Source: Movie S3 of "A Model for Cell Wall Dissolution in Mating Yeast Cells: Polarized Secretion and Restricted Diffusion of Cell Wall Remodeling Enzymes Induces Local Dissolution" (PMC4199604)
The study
The authors ask how Saccharomyces cerevisiae cells control where and when the cell wall is opened during mating. They expose haploid cells to synthetic pheromone, without a mating partner, in physical environments that differ in how much of the cell surface touches a solid, impermeable surface.

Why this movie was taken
It is one of three independent repeats of the basic flow-chamber condition. MATa bar1Δ cells (lacking the protease that degrades α-factor) are held between a silicone ceiling and a glass floor about one yeast cell apart, while medium containing 50 nM α-factor is perfused through for five hours at room temperature. Single panel, differential interference contrast (20x), no fluorescent marker. One image every 10 min; printed clock in h:min, 0:00 to 5:00. White arrows were added by the authors to point out particular cells. Scale bar 10 µm.

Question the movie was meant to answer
What happens to the growth, shape and integrity of individual confined cells during five hours in pheromone, and do all cells behave alike?

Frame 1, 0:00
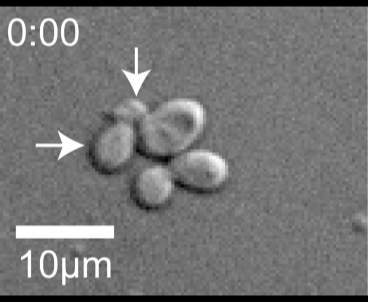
These are haploid MATa budding yeast, each a turgid protoplast held in by a wall of glucan, mannoprotein and some chitin. In other work, α-factor binding the receptor Ste2 releases Gβγ, which drives a MAP kinase cascade ending in Fus3. Far1 then arrests the cell in G1, while Cdc42 steers actin, secretion and wall synthesis to one site, building a mating projection. In a real mating, the wall is opened only where two partners press together, because a hole facing the medium would let turgor burst the cell. Here no partner exists, and without Bar1 the cells cannot degrade the pheromone, so the signal should stay high. Ceiling and floor press on much of each wall, testing whether such contact can stand in for a partner.

At the start, the cluster of about five cell bodies still looks vegetative: smooth ovals or rounds, roughly 4 to 7 µm long, with no pointed projections. The largest contains depressions that are probably vacuoles. Some touching pairs may be mothers with daughters still attached, so their cell-cycle stages may differ, which DIC cannot settle. All have a clear refractile edge, consistent with intact cells, although the small upper arrowed one is indistinct and may be partly overlapped or out of focus.

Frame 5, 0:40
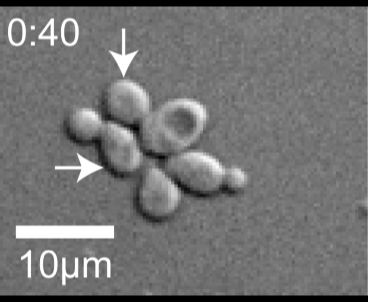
Despite the pheromone, these cells are still budding rather than building mating projections. The left arrowed mother carries a bud by 0:10 that swells to about 3.3 µm by 0:40, while the mother barely enlarges. The lower right cell forms a pointed tip at 0:20 that becomes a round bud behind a narrow neck, which distinguishes it from a broad-based projection. The upper arrowed body, indistinct at first, now reads as a growing cell, probably the large vacuolated cell's bud, reaching about 4.4 µm.

In other work, cells past Start resist arrest because G1 cyclin–CDK blocks signalling at Ste5 and promotes Far1 destruction. These cells had therefore probably committed before the signal took hold, and Cdc42 still directs wall synthesis into the buds. The lower cell looks pear-shaped from 0:10 and then changes little, so this may be reorientation rather than early polarisation. All cells keep sharp refractile outlines, with no sign of lysis.

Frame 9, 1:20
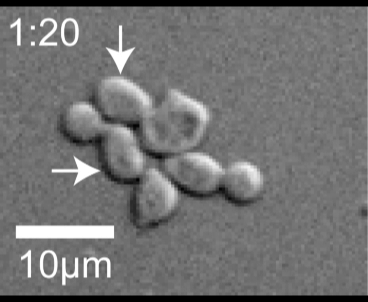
The population is now splitting: unbudded cells turn to pheromone-directed growth while budded ones finish the cycle already begun. The lower cell's broad end bulges by 1:00 and sharpens to a point by 1:20. This tip lies opposite its narrow end, so the earlier pear shape did not mark the projection site. The large vacuolated cell grows a blunt corner by 1:10, sharper at 1:20, while its vacuole depression stretches and divides into two. Both tips are broad-based and neckless, as expected of early projections, probably because Cdc42 has focused actin and secretion there. They point in different directions, which fits perfusion offering no common gradient.

The right-hand bud widens steadily, by about 0.5 µm every ten minutes, from about 2.1 to 3.6 µm at 1:10 and then slows, whereas the left bud barely grows, possibly near division. The upper arrowed cell lengthens to nearly 6 µm without a distinct tip. No cell visibly lyses, although the large cell's edge beside its tip is faint.

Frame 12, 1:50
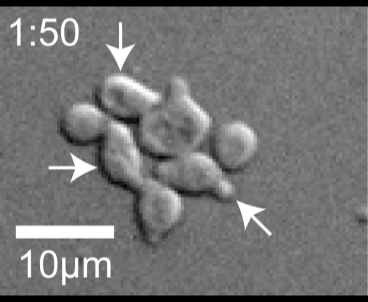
The right-hand mother finishes its cycle and comes under pheromone control almost at once. Its daughter breaks away between 1:30 and 1:40, showing that the septum has been cut. By 1:40 the mother has a tapered tip close to the old neck, and by 1:50 a knob about 1 µm wide. Division probably returned it to G1, where Far1 can hold it. In other work, cells in high uniform pheromone project by default from the presumptive bud site [PMC3718343]. A new bud is possible, but the tapered start favours a projection. The detached daughter remains round.

The large cell's corner has become a blunt finger roughly 2 µm long, so its growth is now confined to the tip. The upper arrowed cell tapers toward that neighbour by 1:40, then by 1:50 abruptly gains a round pit and much harsher contrast while its tip stops advancing. This may be a first loss of turgor, though a vacuole or focus change could look alike. The left arrowed cell tapers at the end opposite its bud, reaching the lower cell, and has probably divided. The lower cell is briefly smaller and brighter at 1:30 but recovers, so that was probably tilt or focus, not lysis.

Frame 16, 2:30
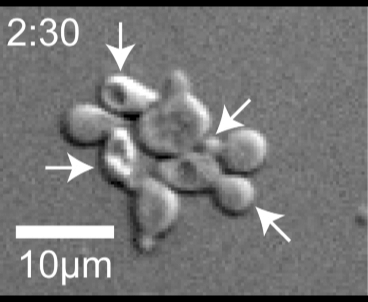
Confined cells now seem to be losing integrity one at a time. The upper arrowed cell's pit, first seen at 1:50, deepens until about 2:10 and never clears, so a passing focus change is unlikely and the cell has probably failed. The left arrowed cell follows between 1:50 and 2:00, abruptly becoming pitted and sharply ridged, then staying shrunken. Such a step is too fast for growth and suggests lost turgor after a wall breach, although DIC cannot show the breach. Both cells were tapering toward a neighbour when they changed. With no partner, trapped wall-remodelling enzymes may be over-thinning the wall.

I would revise the earlier projection call: the right-hand mother's knob swells steadily to a neck-bound sphere nearly 4 µm wide, favouring a new bud and incomplete arrest. The mother becomes pitted by 2:30, so extruded protoplasm is also possible.

Others keep polarising. The far-left round cell, which grew as the left cell's bud, stays smooth and tapers along its pitted mother, so the two had probably divided. The lower cell's tip gains a small knob. Another knob appears between the large cell and the detached daughter from 2:20; its owner is unclear.

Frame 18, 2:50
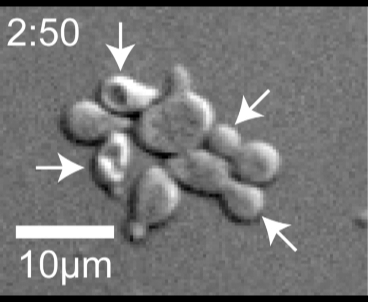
The detached daughter is now producing a rounded outgrowth, which settles the unclear knob's owner. The knob swells from little more than 1 µm to about 2.6 µm across, joined to the daughter by a constriction, and pushes her away from the large cell. At the same size it widens as fast as the early right-hand bud did, about 0.5 µm in ten minutes, and the daughter does not clearly shrink. Both points favour a bud from an incompletely arrested cell, although DIC cannot exclude protoplasm ballooning through a locally weakened wall.

Her mother's pit fades by 2:50, so it was probably a vacuole or focus change rather than failure. Her sphere has stopped swelling and become pear-shaped, with a broader junction, which weakens my bud interpretation.

The large cell's finger lengthens and narrows, as expected if Cdc42-directed secretion remains focused at its tip. The far-left cell's projection now shows clearly as a slender extension reaching the large cell, partly because the neighbour moved aside. The upper and left arrowed cells stay pitted without recovery, consistent with irreversible loss of turgor.

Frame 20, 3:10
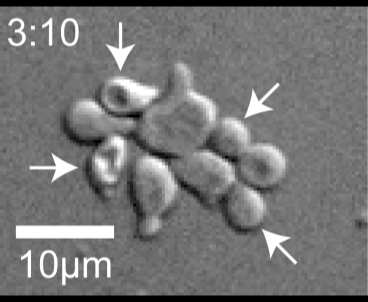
The right-hand mother now appears to divide again, showing that this cell kept cycling in pheromone. A fine boundary crosses the junction with her sphere at 3:00, and by 3:10 a cleft separates them and the sphere has swung aside as a smooth, turgid cell. This looks like septation followed by cell separation, about 80 minutes after the knob appeared. It restores the bud interpretation I weakened at 2:50, when the broader junction was probably a matter of viewing angle.

Her earlier daughter's outgrowth enlarges a little more slowly, to about 3.3 µm wide, and stays constricted while the daughter keeps her size, which further supports budding over extruded protoplasm. Mother and daughter may share a weak response or have adapted to the signal, but DIC cannot show which.

The large cell's finger lengthens slightly, so polarised growth continues alongside budding. The lower cell turns, and its knob widens to about 2 µm; bud or projection remains open. Both pitted cells stay unchanged, consistent with death.

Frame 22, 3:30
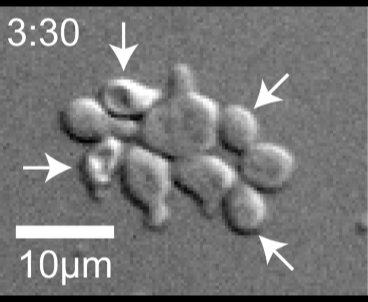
The right-hand mother appears to switch from budding back to polarised growth soon after her second division. A faint corner beside the site where her latest daughter separated sharpens by 3:20 into a tapered, neckless point, still present at 3:30. This probably means that G1 reopened a window in which Far1 can hold the cycle and Cdc42 can recruit secretion near the old bud site. Her first bud also began as a taper, so an early bud remains possible. The new daughter stays round.

The lower cell's knob loses most of its constriction and becomes a short finger continuous with the body, favouring a projection over a bud, although the cell has also turned. The first daughter's outgrowth reaches about 4 µm and is displaced outward with a clearer boundary, perhaps as division approaches, while she becomes oval.

The large cell's finger has paused. Both pitted cells remain unchanged, and no other cell visibly fails.

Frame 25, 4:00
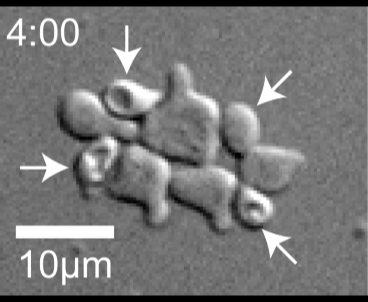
Another confined cell abruptly fails: the right-hand mother's second daughter, smooth at 3:30, is pitted and sharply ridged by 3:40, shrinks from about 4.5 to 4 µm across, and stays that way. This matches the two earlier failures and suggests sudden turgor loss. It had shown no projection since separating about half an hour earlier, so a long tip is not a prerequisite. Wall-degrading enzymes may have been triggered where it touched solid surfaces or neighbours, though a weak birth scar is an alternative; DIC cannot locate a breach.

Survivors keep polarising. The mother's tapered point lengthens into a blunt, neckless finger, making an early bud unlikely. Her first daughter grows a corner at 3:40 and a sharp point by 4:00, directed away from her rounded offspring, so she has probably divided and re-entered G1. The large cell starts a second site: while its first finger stays static, its corner facing the right-hand mother draws out from 3:40 into a process that meets her by 4:00, probably because Cdc42 has moved there.

The lower cell keeps its finger while its body broadens toward the pitted left cell; growth or flattening could explain this.

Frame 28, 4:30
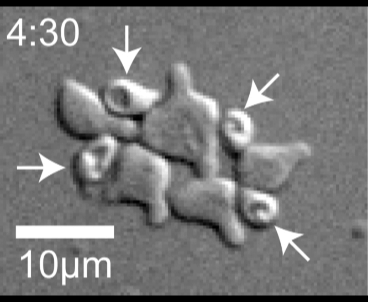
A fourth cell now fails: the first daughter's offspring, smooth at 4:00, is pitted and ridged by 4:10, shrinks from about 5.4 to 4.4 µm long, and does not recover. The adjoining first daughter stays intact, so the two had probably completed division. Like the other recent casualty, this cell was born in pheromone and collapsed without a visible projection. Premature wall opening triggered by contact remains plausible, but weak birth scars are still possible.

Survivors keep polarising, some at new sites. The far-left cell bulges at 4:10 and sharpens a second point by 4:20, on the side away from its older extension. The large cell's second process, about 1 µm wide, lengthens and apparently pushes the right-hand mother aside, while its first finger stays unchanged. Cdc42 has probably moved to fresh sites in both cells after the first tips stalled. The mother's finger grows to over 2 µm, and the first daughter's point becomes a narrow tip.

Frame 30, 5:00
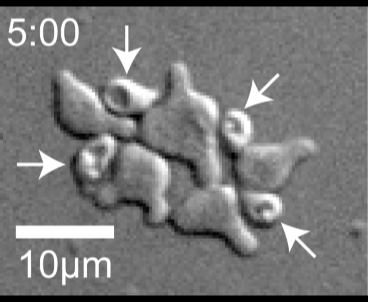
The surviving cells keep growing at their projections, and no further cell visibly fails. The far-left cell's newer point advances by nearly 1 µm while its older extension stays put. The large cell's lower process lengthens and broadens at its base, shifting the right-hand mother aside; her finger tip moves farther than her body, so some of that is her own elongation. The first daughter's tip also extends slightly. Cdc42-directed secretion probably remains active at these sites. A smooth lobe emerges from beneath the left pitted cell, perhaps a second projection from the lower cell, whose first finger is static, though an old bud of the dead cell is possible.

All four arrowed cells remain shrunken and pitted, supporting irreversible turgor loss. Five neighbours, similarly confined and pheromone-treated, stay intact with projections. Confinement therefore did not breach every wall within five hours; contact geometry, age or signalling may set the threshold. This movie has no unconfined comparison, so it cannot prove that contact triggers opening.

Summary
Α-Factor acts through Ste2, Gβγ and a MAP kinase cascade, so that Far1 holds cells in G1 and Cdc42 focuses secretion and wall synthesis into a projection; this is known from other work. A mating cell must also thin its wall without bursting. Here the cells first finished cycles already begun, the right-hand bud growing until about 1:10 and separating by 1:40. Broad, neckless projections appeared at 1:00–1:20, and the large cell had a clear finger by 1:50. Arrest was incomplete: the right-hand mother and her first daughter budded again before returning to polarised growth (3:20–4:00). Four cells abruptly became pitted, ridged and usually smaller, without recovering: the upper cell from 1:50, the left cell at 2:00, and two cells born during the movie at 3:40 and 4:10. This probably reflects turgor loss after wall failure. In the study's sorbitol movie, many cells take on the same pitted look within ten minutes of losing osmotic support. At 5:00, five survivors carried projections, some with a second one. Pheromone thus reshaped most walls but apparently breached only some.

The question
Confined cells do not behave alike. Some first bud, then most grow projections, and four of nine tracked bodies apparently lose integrity at different times while their neighbours stay intact; the other two repeats also mix collapsed cells with intact, projecting ones. The movie answers clearly for growth, shape and heterogeneity (0:00, 1:50, 2:50, 5:00), and partly for integrity. Collapses lie between 1:40 and 1:50 (deepening to 2:10), 1:50–2:00, 3:30–3:40 and 4:00–4:10; 4:00 and 5:00 show that they persist. DIC shows neither the breach nor its position, and there is no viability dye. Nor can one cluster, without unconfined or pheromone-free cells, show that surface contact caused the failures.

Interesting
First, the upper and left cells failed while tapering toward a neighbour, but two casualties born in pheromone failed without a visible projection, the first about 30 minutes after separating. New daughters may have vulnerable walls or birth scars. Confidence is low, because the first daughter and the far-left cell, also grown as buds in pheromone, survived. Tracking many lineages with propidium iodide and Calcofluor, with and without confinement and pheromone, would test this.

Second, the right-hand mother and her first daughter both budded in 50 nM α-factor, then polarised, although other work places the switch from budding to projections near 1 nM [PMC4831791]. Related cells may share weak arrest, perhaps through inherited low Far1 or Ste5 signalling. Confidence is moderate for the switch and low for the cause. Far1 and Whi5 reporters with a FUS1 reporter, compared between sisters and unrelated cells, would test it.

Third, the large cell (from 3:40) and the far-left cell (from 4:10) each grew a second projection while the first stalled. Cdc42 may have relocated, perhaps after the first tip met no partner or was blocked. Confidence is high for the growth and low for the mechanism. Imaging a Cdc42-GTP reporter in open and obstructed chambers would separate these.

